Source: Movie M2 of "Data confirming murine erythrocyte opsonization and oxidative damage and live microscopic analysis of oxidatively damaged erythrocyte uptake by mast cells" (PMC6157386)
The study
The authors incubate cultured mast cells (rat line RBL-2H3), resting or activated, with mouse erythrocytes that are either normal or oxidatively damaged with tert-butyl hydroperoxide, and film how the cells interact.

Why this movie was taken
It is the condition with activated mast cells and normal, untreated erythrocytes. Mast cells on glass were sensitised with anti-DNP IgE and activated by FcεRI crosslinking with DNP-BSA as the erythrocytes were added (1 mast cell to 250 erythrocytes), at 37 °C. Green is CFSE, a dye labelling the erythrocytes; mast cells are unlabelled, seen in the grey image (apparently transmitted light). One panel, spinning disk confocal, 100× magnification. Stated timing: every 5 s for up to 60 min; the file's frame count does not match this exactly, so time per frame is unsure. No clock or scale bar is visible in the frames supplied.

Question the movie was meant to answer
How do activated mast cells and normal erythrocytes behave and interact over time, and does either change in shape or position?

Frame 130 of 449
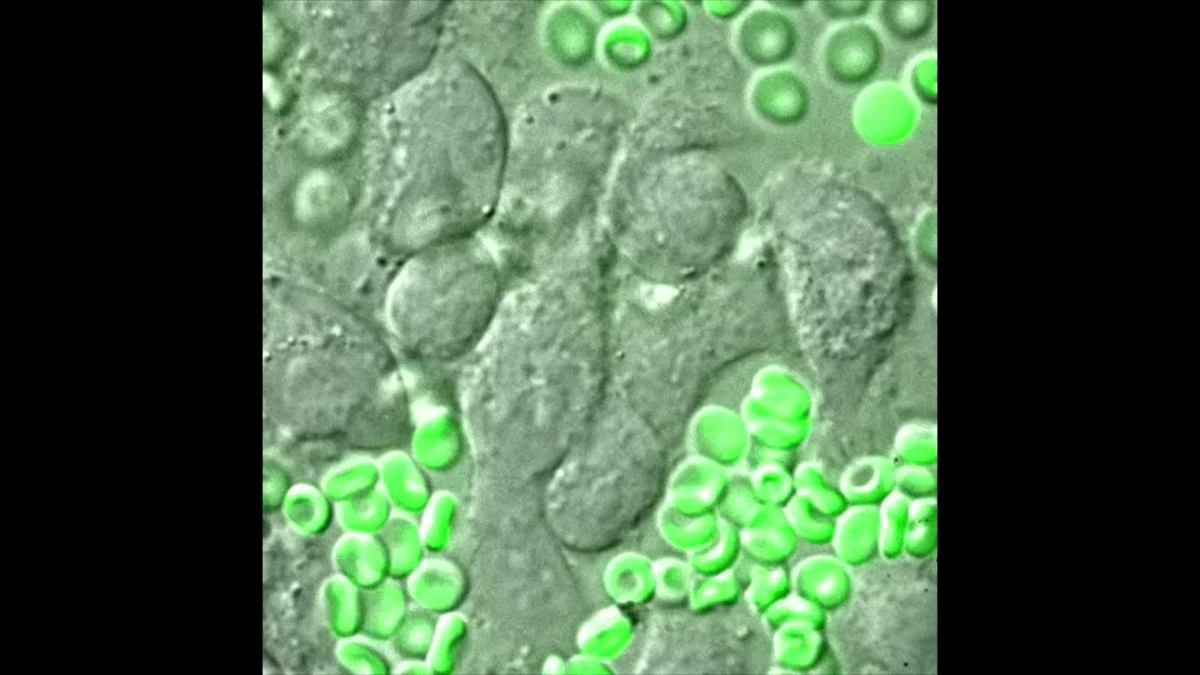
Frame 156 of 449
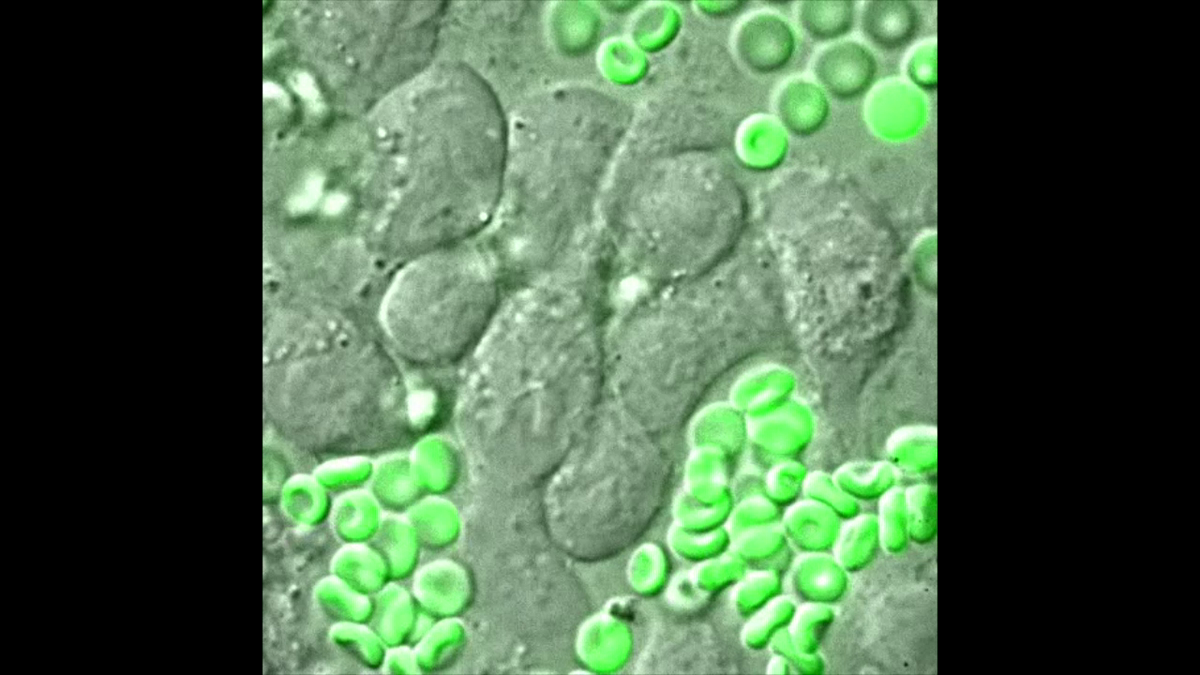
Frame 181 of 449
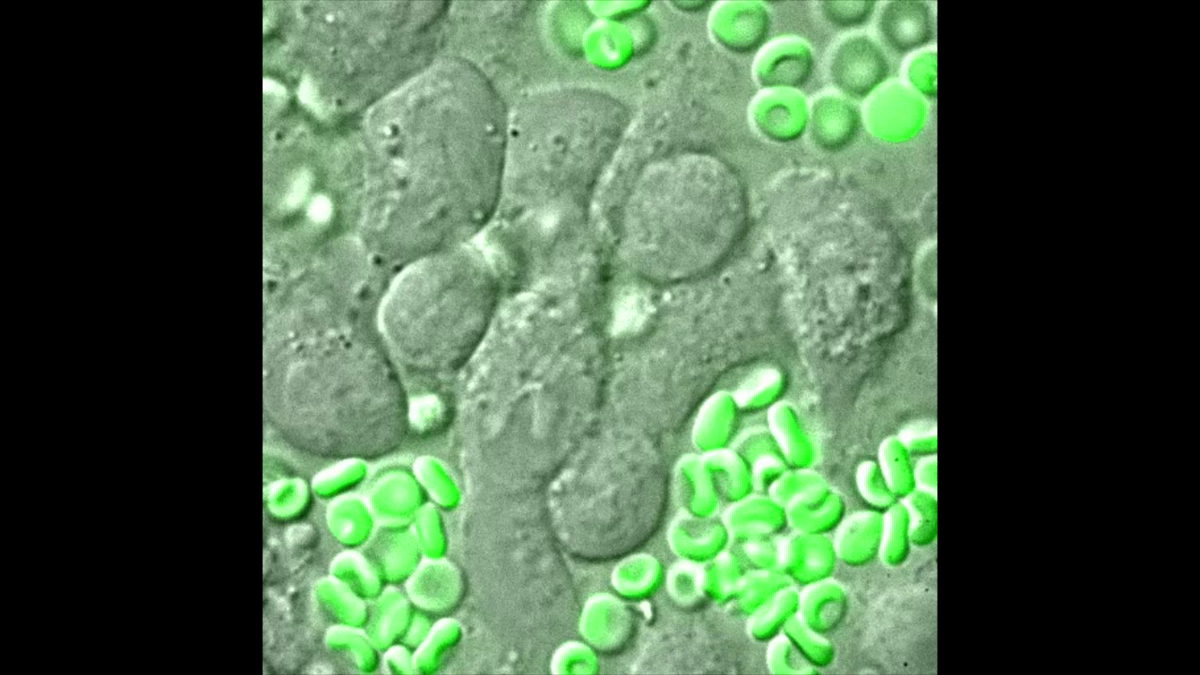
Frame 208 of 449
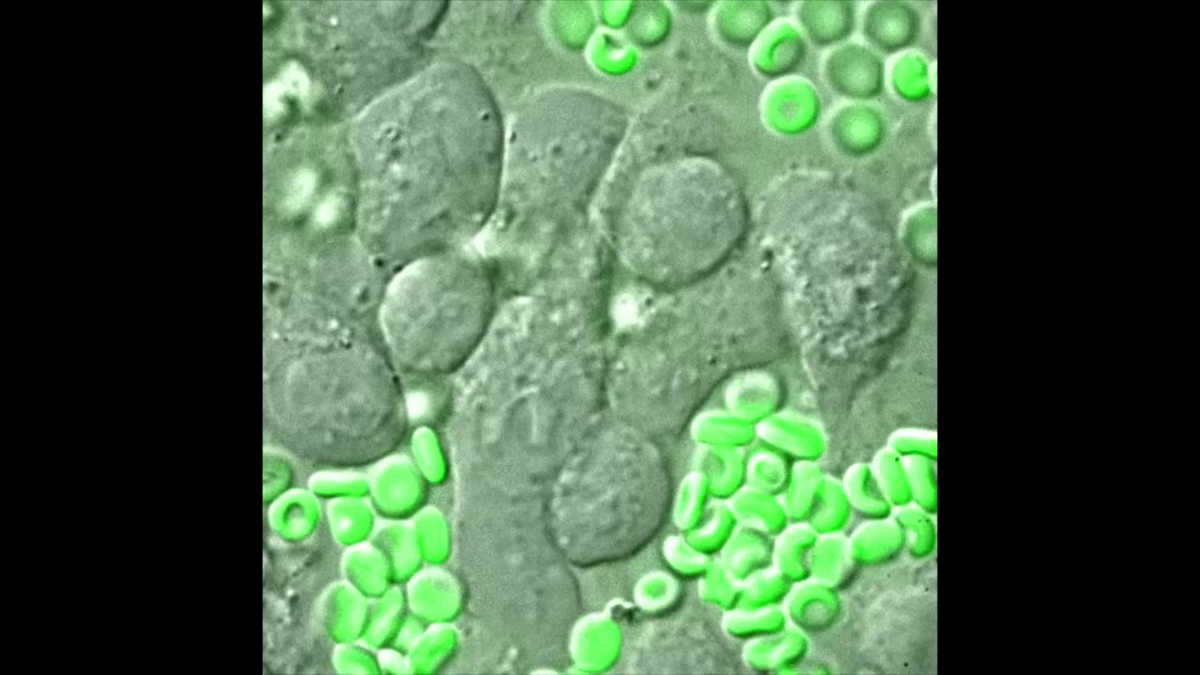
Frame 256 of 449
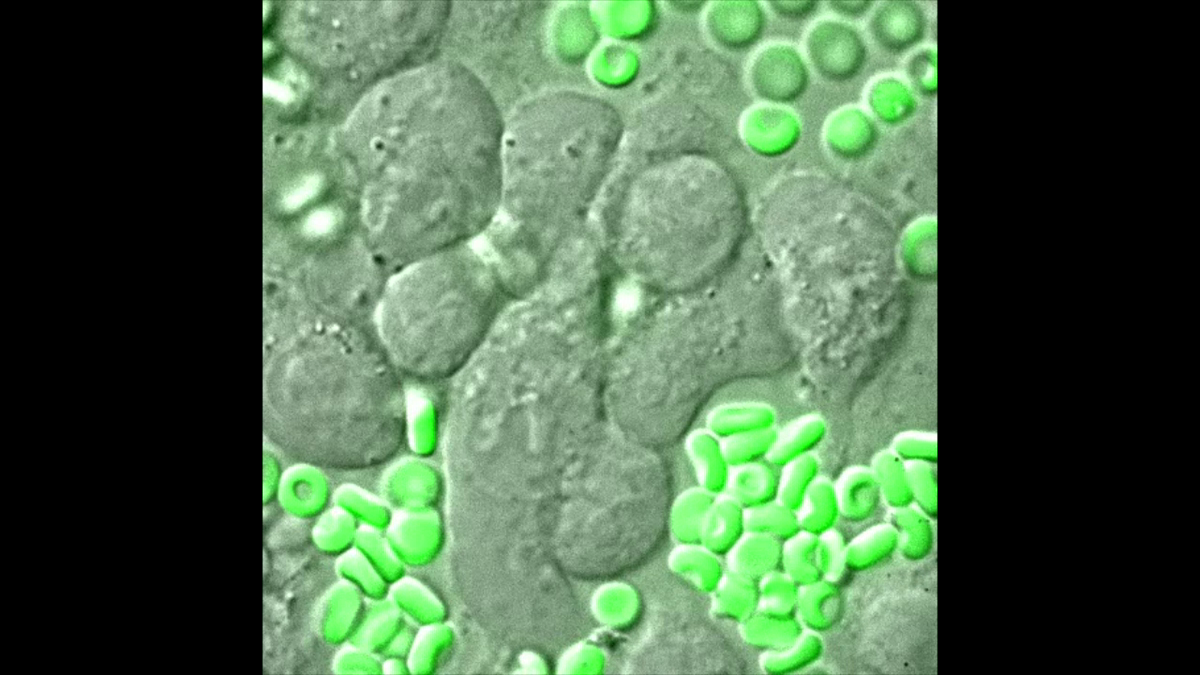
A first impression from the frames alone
Erythrocytes shift from two-sided discs to one-sided cups and plump ovals. Seen: early edge-on cells include thin rods and dumbbells dimpled on both faces (frames 77-106), and slender rods are common around frames 181-257. From about frame 282 the same clusters hold short, thick ovals, many with a single notch on one side (frames 333-449). Established: erythrocytes move along an echinocyte-disc-stomatocyte-sphere series when ion balance, volume or membrane leaflet area changes. Inference: this looks more like a stomatocyte or sphero-stomatocyte shift than simple equal swelling, and it affects cells described as untreated. Mast cell products, CFSE illumination, medium evaporation or cooling are all open causes. Tilt and crowding limit certainty.

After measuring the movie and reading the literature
"Normal" red cells swell and some burst
In one movie meant to show healthy red blood cells beside activated mast cells, the red cells thicken from dimpled discs to cups and plump ovals, two burst on camera, and the paper's own figure shows most of them gone by about 49 minutes, for a reason that was not tested.

What is missing comes first. No file shows normal erythrocytes alone, with resting mast cells, or without illumination, and no volume was measured. The cause is therefore untested, and all counts come from one field of one movie.

The shape change itself is real. Early cells are two-sided discs, rings and dumbbells; late cells are thick ovals, often with one notch. Among cells judged edge-on, 17 of 22 late ones are over 30 px wide, against 4 of 20 in the middle and 3 of 12 early; 2 of 22 late cells are still under 25 px. Medians are 22.6, 26.3 and 34.8 px. Early-to-middle is not significant, the cells were picked by eye, and some lines ran into neighbours; removing the widest values keeps the early-to-late difference. One cell followed in stills from frame 190 to 425 fattens in the same way. Cups also appear in the upper-right group, away from the two lower clusters.

The first reader set this shift apart from simple swelling. The data do not separate them, and the sequel favours swelling. Of 14 sites with abrupt green loss, 2 are cells emptying to an outline, one with a brief green haze; 12 are movement, tilt or focus. Both emptied cells were already round and bright, so no cell was followed from disc to bursting. The link rests on the paper's Fig. 6, which runs beyond the movie: near-spheres at 39 min, few cells at 49 min, and green medium with faint rings at 60 min. The movie has about 365 distinct frames, about 30 min at 5 s. The text does not mention any of this.

It does not repeat in M3 or M1. In M3 discs, cups and rods persist by eye, and the 2 of 6 cells that could be measured kept their width. M1 cells lack dimples throughout. Both hold erythrocytes labelled damaged, which should be the fragile ones, so a sample swap cannot be excluded.

Light damage to heavily labelled cells is my leading guess, because M2 is much greener than M3, but M3's stability and the missing laser settings weaken it. Low osmolarity, handling damage and mast cell products remain.

Swelling through cups to spheres before lysis is known (PMC11854928; PMC8778525). What remains is practical: in this field, after about 40 minutes, most "normal" erythrocytes have gone, so their low uptake then cannot be read as mast cells ignoring healthy cells.

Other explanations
1. Low osmolarity or dish fault (0.2). For: change across the field; mast cells look rounder late in Fig. 6. Against: slow; M3 stable.
2. Mast cell products (0.1). For: activated cells present. Against: upper-right group also changes; M3 has activated mast cells without swelling.
3. Sample swap before figure assembly, so these are the t-BHP-damaged cells (0.12). For: peroxide-treated cells would be expected to be fragile (established knowledge); M3 cells look healthy. Against: M2 matches Fig. 6 and M3 matches Fig. 7 under their stated labels.
4. Handling or staining damage, serum complement or other (0.23). For: crenated and bright spherical cells at frame 1. Against: nothing specific; it was not tested.
5. Tilt, crowding or focus alone (below 0.05). For: cells tumble, and 12 of 14 green-loss sites were movement or focus. Against: followed cell, emptied cells, Fig. 6 end state.

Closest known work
Nearest: PMC11854928 (opened, passages): saponin takes erythrocytes from discs through echinocytes and stomatocytes to spherocytes, with haemolysis. Same: shape order and end. Differs: known chemical, no mast cells.
PMC8778525 (opened, passages): a bacterial toxin makes human erythrocytes swell with shape transitions, coupled to osmotic lysis. Same: swelling before lysis. Differs: cause known, volume measured.
PMC6157386 (opened, source): the same event pictured in Fig. 6, not described.
PMC3056768 (abstract opening only): photodynamic membrane damage by a dye-peptide; a lead only.
Left as new: only that this undescribed event affects the sample labelled normal. No paper on CFSE-labelled erythrocytes lysing under imaging or beside activated mast cells came up.

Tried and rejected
Watershed segmentation failed on crowded clusters. A dimple-area score did not separate early from late, because gaps between cells count as dimples: right cluster 0.31 early, 0.45 middle, 0.38 late; left cluster 0.28 to 0.34; this does not support the reading but cannot see the effect. A first width script crashed. Of 14 green-loss sites, 12 were not lysis. Background green rose only 28 to 30 in compressed steps, so no accumulated dye is shown within the movie. An M3 rod script gave edge positions, not widths. M3 segmentation gave usable series for 2 of 6 cells; the others failed or merged.

